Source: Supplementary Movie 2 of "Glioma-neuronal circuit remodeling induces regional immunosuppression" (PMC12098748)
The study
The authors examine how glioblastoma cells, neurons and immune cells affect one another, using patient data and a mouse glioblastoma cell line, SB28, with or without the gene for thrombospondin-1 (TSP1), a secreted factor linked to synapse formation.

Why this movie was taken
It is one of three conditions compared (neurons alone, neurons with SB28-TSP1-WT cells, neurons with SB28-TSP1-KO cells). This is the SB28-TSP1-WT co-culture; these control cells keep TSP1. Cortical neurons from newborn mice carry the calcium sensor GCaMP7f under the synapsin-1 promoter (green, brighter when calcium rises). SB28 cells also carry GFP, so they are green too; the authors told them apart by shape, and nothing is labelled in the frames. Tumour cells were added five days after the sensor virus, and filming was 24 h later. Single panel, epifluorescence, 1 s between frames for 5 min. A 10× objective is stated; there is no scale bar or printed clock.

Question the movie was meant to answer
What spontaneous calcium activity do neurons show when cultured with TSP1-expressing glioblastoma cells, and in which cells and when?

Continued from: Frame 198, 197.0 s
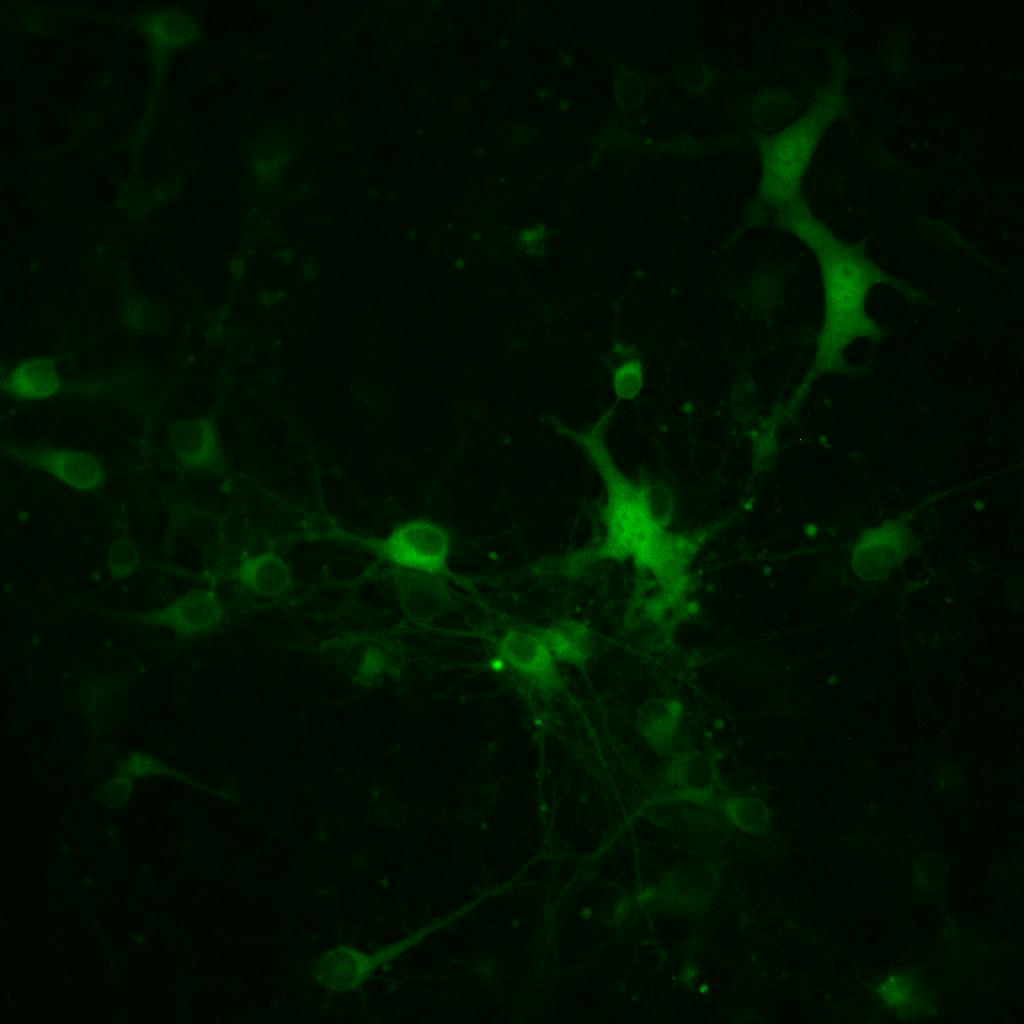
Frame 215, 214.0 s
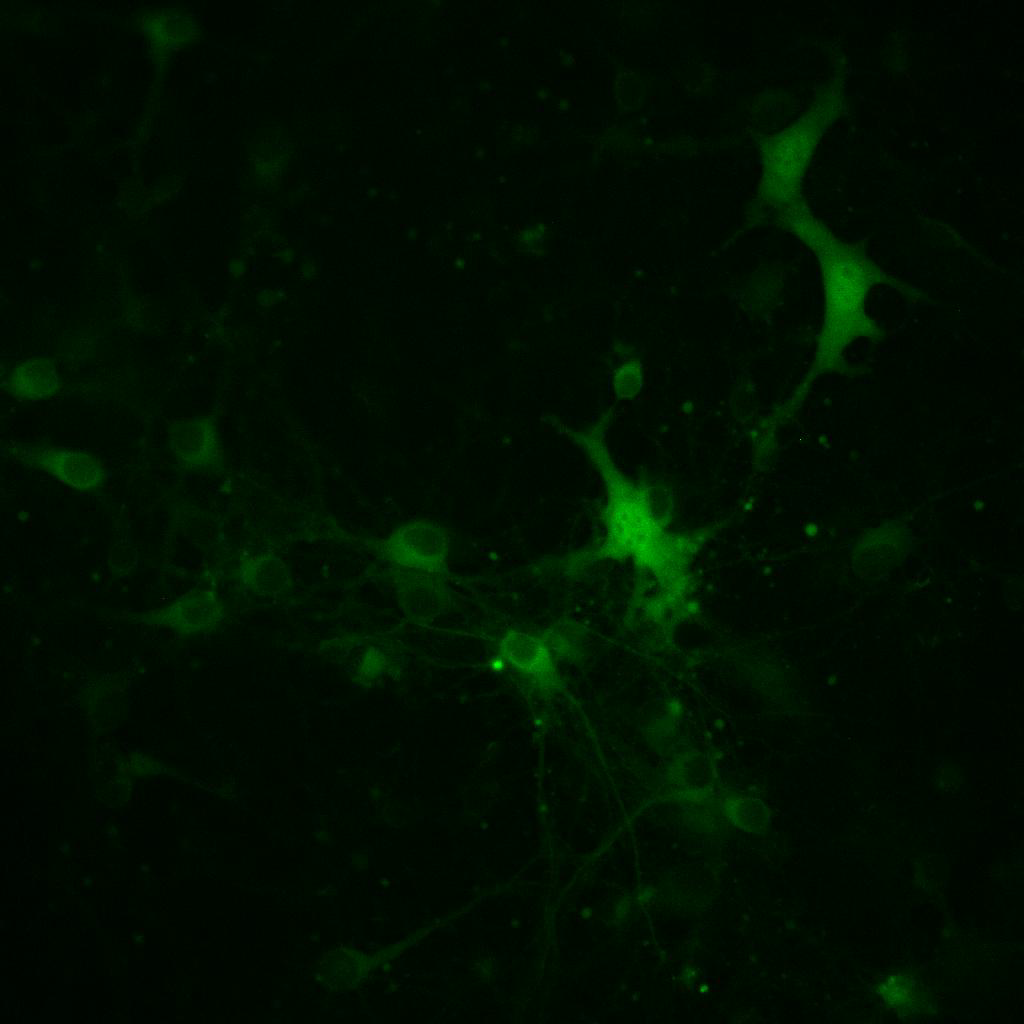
The network recovers from its sixth burst and stays quiet, as the recruited neurons extrude or sequester their calcium. The soma tucked against the mid-mesh neuron and the one across from the large soma lose most of their extra signal by 200-203 s, and the far neuron with the long process fades too. The large soma on the mesh side of the central tumour cell reaches about a tenth of its rise by 206 s, close to the tucked soma and the one across from it. Only about 21 s have passed since burst onset, so the silence does not yet test the roughly 40 s pace.

The out-of-focus cell beside the tumour cell's ragged edge switches on again at about 208-209 s and is in its plateau at 214 s while the main ensemble rests. Its plateaus have now begun about 7-15 s after five of the six bursts, the exception being the burst that arrived when it was already active. It has also activated without a preceding burst, at about 148 and 181 s. Bursts may therefore nudge the phase of a cell that oscillates by itself, but chance alignment is not excluded.

The mid-mesh and teardrop-shaped neurons and tumour GFP stay nearly constant.

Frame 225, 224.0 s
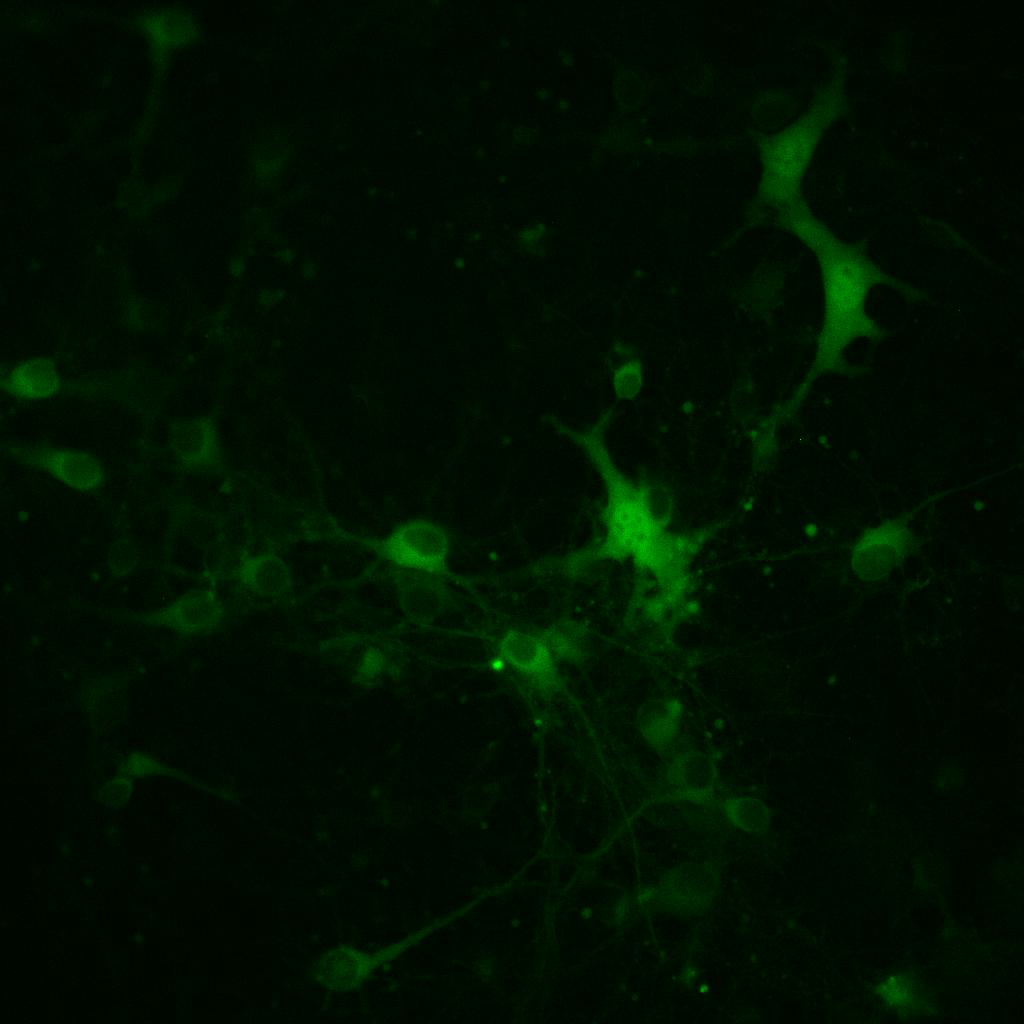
The network fires its seventh synchronous burst at 221 s, only about 27 s after the sixth, so the roughly 40 s pace I favoured was not stable. The same neurons can re-ignite early, which points back to a variable trigger acting on recovered synapses.

A smaller event precedes this burst by 6 s. At 215 s the soma beside the far neuron's long process has a very strong transient, more than three times its resting signal, and the paired small somata near the culture's edge also rise strongly. The soma across from the central tumour cell nearly doubles and the small soma at the tumour process's tip rises clearly, but the far neuron and the tucked soma rise only a little and the large soma hardly at all. It has largely faded by 219 s. This subset may have fired without reaching ignition threshold, or primed the later burst, but one case cannot decide.

The burst at 221 s is itself incomplete. The soma across from the tumour cell, the far neuron and the large soma rise, but the soma tucked against the mid-mesh neuron and the one at the tumour process's tip respond weakly, and neurons beside the joined tumour cells stay silent. Synapses partly depressed by the smaller event could explain this. Neurites dim quickly by 222 s, while the large soma and the one across from it stay raised. The ragged-edge glow is gone by then. The mid-mesh neuron and tumour GFP stay nearly steady.

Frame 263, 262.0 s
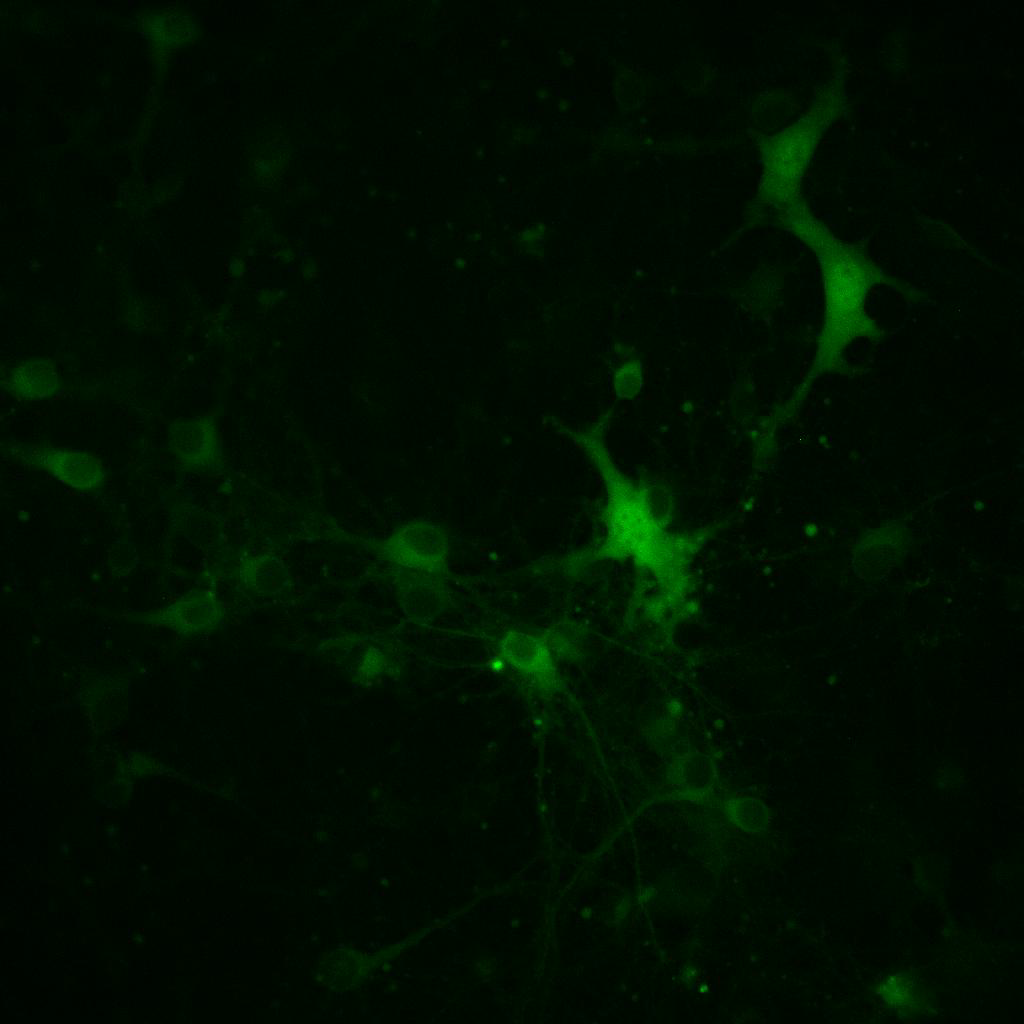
The network recovers from its seventh burst and then rests with no new shared rise, as the recruited neurons extrude or sequester their calcium load. The soma across from the large soma loses most of its extra signal by 230 s. The far neuron with the long process and the paired small somata near the culture's edge fade further by about 237 s, and the large soma is close to rest by then. With its slow tail, a missed full burst is unlikely. By 262 s the silence has lasted about 41 s since the burst, matching the longer earlier intervals. The early seventh burst therefore did not begin a lasting faster pace; bursting remains variable.

The out-of-focus cell beside the tumour cell's ragged edge has another plateau, from about 233 to 242 s and gone by 246 s, so it begins about 12-13 s after the burst. A plateau has now begun 7-15 s after six of seven bursts. That is more than chance would usually give, modestly favouring a delayed network influence, but the cell also activates without bursts and this is one cell. A further diffuse cell near the star-shaped one has repeated brief plateaus on its own, faster timing.

The mid-mesh neuron and tumour GFP stay nearly constant.

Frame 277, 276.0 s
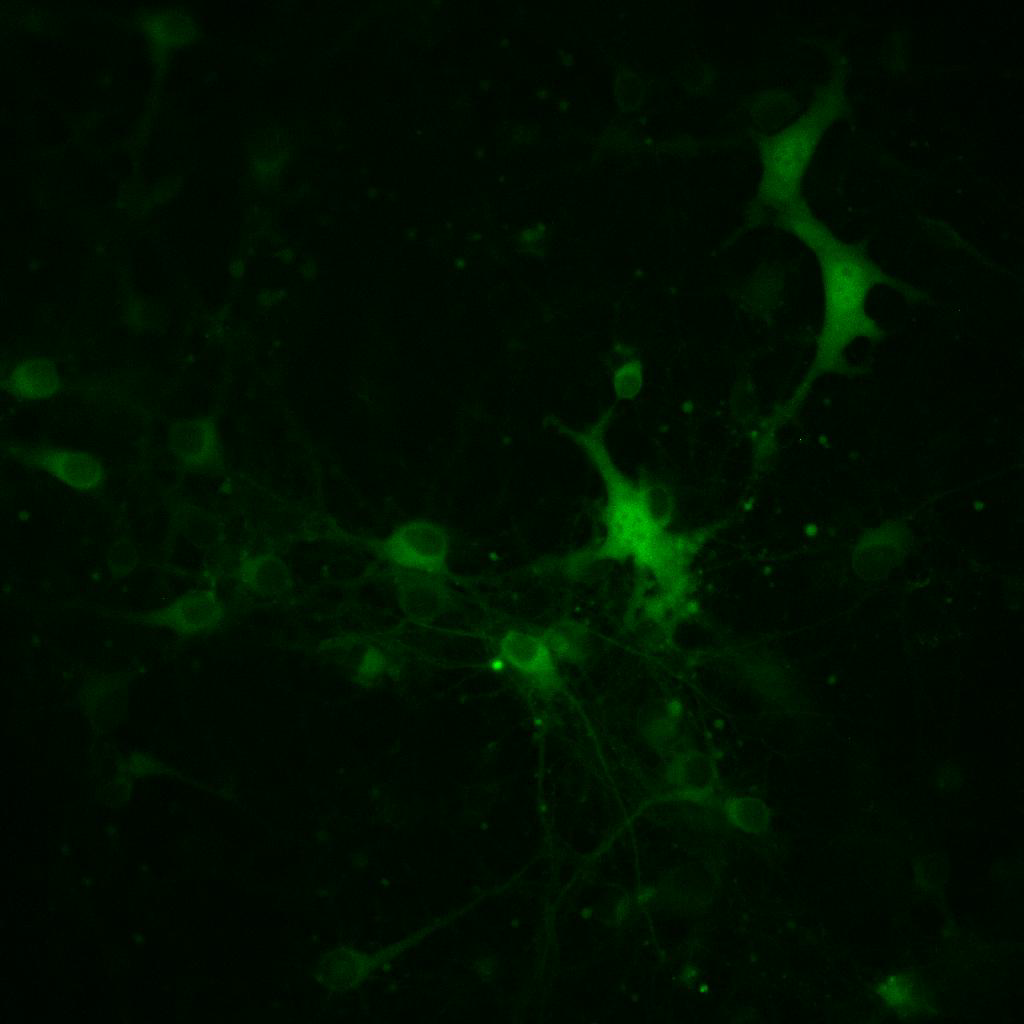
The network fires an eighth synchronous burst at 263 s, about 42 s after the seventh, and it is the largest so far. Calcium rises in the usual ensemble: the large soma on the mesh side of the central tumour cell, the soma tucked against the mid-mesh neuron, the far neuron with the long process and the small soma at the tumour process's tip. Neurons beside the joined tumour cells, silent in the seventh burst, join strongly again, and a faint cell beside the lower joined tumour cell responds for the first time. Four of the last five intervals are near 40 s. A slow recovery process may therefore set the usual pace, with the early seventh burst an exception, perhaps helped by the subset that fired just before it. The incomplete seventh burst and the full eighth fit synapses that were less rested in the first case, though recruitment also varied earlier.

Neurites and most somata lose much of their signal by 267 s, while the large soma, with the biggest transient, remains slightly raised at 276 s. The dim neuron touching it barely responds, and the mid-mesh neuron and tumour GFP stay steady.

The out-of-focus cell beside the ragged edge enters another plateau at about 272-273 s, 9-10 s after the burst. That now follows seven of eight bursts, so a delayed network influence gains some support.

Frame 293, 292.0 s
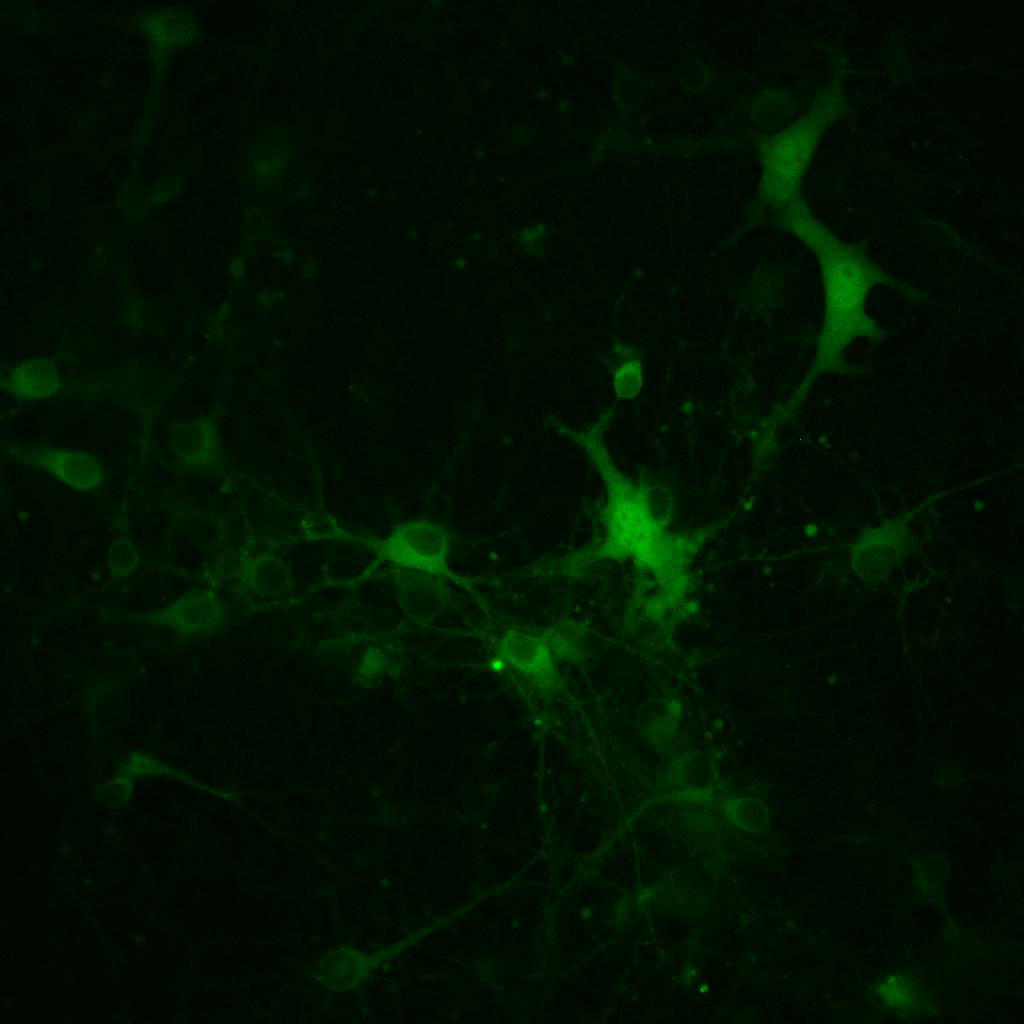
The network has begun a ninth synchronous burst, about 29 s after the eighth, and a smaller event again comes first. At 283-284 s calcium rises in the paired small somata near the culture's edge, in the soma beside the far neuron's long process and, less strongly, in the far neuron itself and the soma across from the central tumour cell. It largely fades by 287 s while the large soma stays near rest. A similar subset fired 6 s before the early seventh burst; here the gap is about 9 s. Two short intervals with this prelude strengthen the idea that partial firing primes early re-ignition, although both could reflect rising network excitability, and the first two short intervals had no such prelude.

At 292 s calcium is raised in the large soma's branches, the one across from it, the paired somata and cells beside the joined tumour cells. Nearly all of these rises are modest and neurites are already bright, so this frame is probably at the onset, though a weaker burst is possible. The soma tucked against the mid-mesh neuron has risen only slightly. The out-of-focus cell by the ragged edge left its plateau at about 284 s; the mid-mesh neuron and tumour GFP stay nearly steady.

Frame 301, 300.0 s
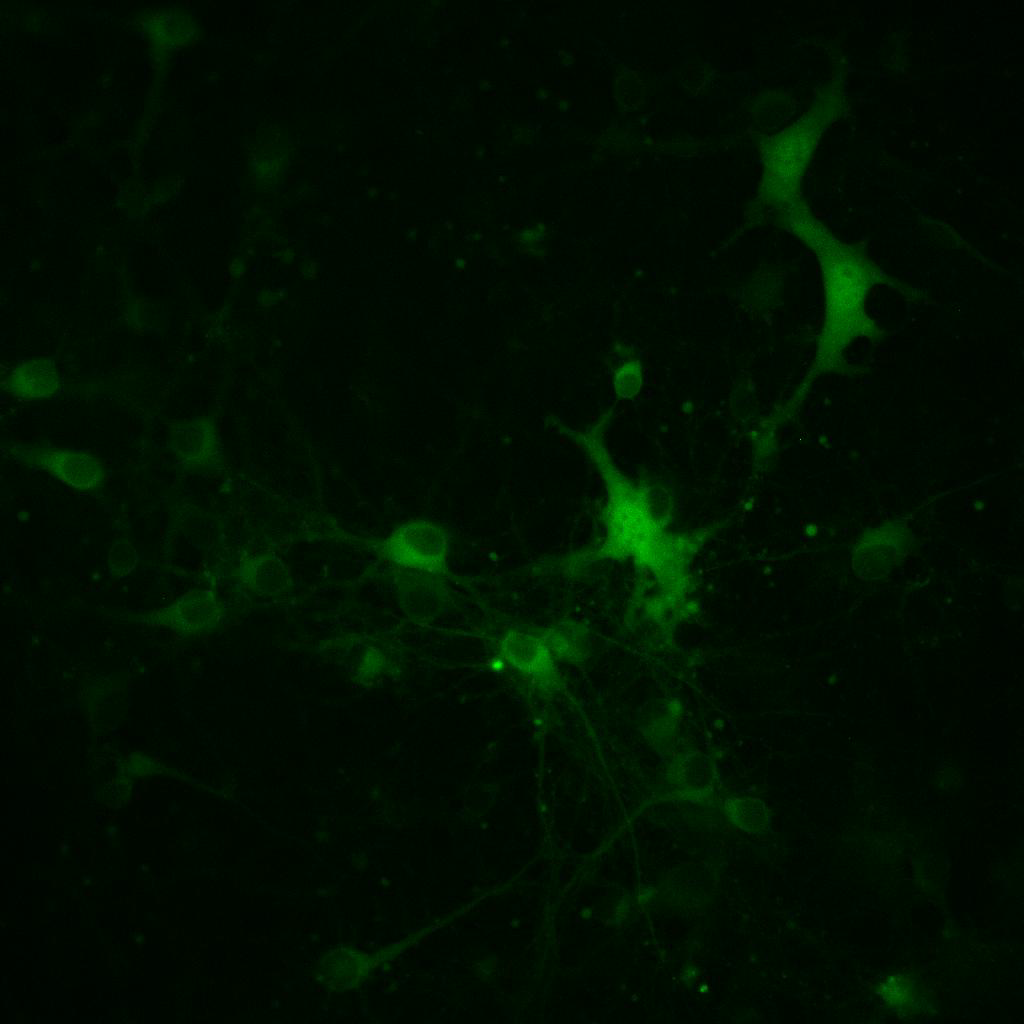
The network completes its ninth synchronous burst, about 30 s after the eighth. The previous frame caught the onset: calcium jumps at 293 s in the large soma on the mesh side of the central tumour cell, the one across from it, the far neuron with the long process and the small soma at the tumour process's tip. The soma tucked against the mid-mesh neuron also joins strongly, so my weaker-burst alternative is unlikely for the core cells, but the neurons beside the joined tumour cells respond only weakly.

Fine neurites, some tracing the tumour process, have largely dimmed by 295 s. Cell bodies are still clearing calcium when filming ends: the large soma at 300 s keeps about a seventh of its rise, and so does the far neuron, roughly. The mid-mesh neuron and tumour GFP stay nearly steady.

Over five minutes, a core neuronal ensemble fired nine times at intervals of about 24-42 s. A second group, beside the joined tumour cells, joined strongly in only some bursts, and a few neurons were consistently left out. Recurrent excitation probably unites the core, with recovery and a variable trigger setting the timing. Several out-of-focus cells ran slow calcium plateaus on their own schedules. Whether tumour TSP1 strengthens the coupling requires the neuron-only and knockout cultures.

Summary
The neurons in this culture behave as a coupled network. Most of them stay at rest, then many admit calcium together, and GCaMP7f reports a shared transient. The movie opens on a decline, probably the tail of an earlier burst. Nine synchronous bursts follow, near 20, 44, 72, 113, 152, 194, 221, 263 and 293 s. Intervals run from about 24 to 42 s: short at first, then mostly near 40 s, with shorter ones before the seventh and ninth bursts.

Recurrent excitation probably recruits the ensemble within about a second. Recovery of synapses and excitability, plus a variable trigger, probably sets when it fires again; in other cortical cultures, synaptic depression and slower adaptation explain silences of tens of seconds (PMC3795681). Fine neurites lose about half their signal in 1 s, somata in about 2 s, and most somata need 6-11 s to return close to rest. The large soma beside the central tumour cell looks slow only because its transients are big. Recruitment differs between bursts, and a few visible neurons hardly respond. Separately, several out-of-focus cells run calcium plateaus lasting several seconds on their own timing. The tumour cells' GFP stays nearly constant, so lamp changes do not explain the bursts.

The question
With TSP1-expressing tumour cells, the neurons show repeated, largely synchronous calcium bursts. The recurring members include the large soma on the mesh side of the central tumour cell, the one across from it, the far neuron with the long process and the soma tucked against the mid-mesh neuron. The mid-mesh and teardrop-shaped neurons barely respond.

The movie answers this clearly for which cells and when. Frames at 20, 44, 72, 113, 152, 194, 221, 263 and 293 s show the bursts; those at 71, 112 and 193 s show the main ensemble at rest. It answers only partly for cell identity, judged by shape, and for firing order, hidden by 1 s sampling. It cannot show that TSP1 or tumour cells cause the synchrony: the companion neuron-only and knockout movies each show about seven shared bursts over the same number of frames, so synchrony does not need the tumour cells or their TSP1. In other work, glioma cells rich in TSP1 increased network bursts and synchrony in neuron co-cultures (PMC10191851); one field per condition cannot test that here.

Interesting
First, an out-of-focus cell beside the central tumour cell's ragged edge switches on ten times, near 6, 29, 53, 82, 120, 149, 181, 209, 234 and 273 s. It rises within 2-3 s and holds a plateau for about 8-11 s, unlike the sharp rise and decay of the burst neurons. Plateaus begin 7-15 s after seven of the first eight bursts, but also twice without one. A star-shaped cell and other diffuse cells do likewise, each on its own timing, and similar slow cells appear in both companion movies, so this is not specific to TSP1 or tumour cells. They could be glia carrying the sensor, since astrocyte calcium rises can last several seconds (PMC5524333), or neurons with prolonged firing. Confidence is high that the transients are real, low for the cell type and for any drive from bursts. Confocal imaging with astrocyte and neuron markers, and blocking spikes with tetrodotoxin, would test this.

Second, a subset including the paired small somata and the soma beside the far neuron's long process fires at 215 and 283 s, about 6 and 9 s before the seventh and ninth bursts, both early. Partial firing may prime ignition. Confidence is low, with two cases and earlier short intervals showing no clear prelude. Fast imaging and optogenetic stimulation of that subset would test it.

Third, burst recruitment is graded. Neurons beside the joined tumour cells respond strongly at 72, 152 and 263 s, moderately or weakly in most other bursts, and hardly at all at 221 s, just after a partial event. This group may sit near its firing threshold and join only when drive is strong and synapses are rested. Confidence is high for the variation, low for the cause or any tumour influence. Patch recording from that group during imaging, near and far from tumour cells, would separate these.

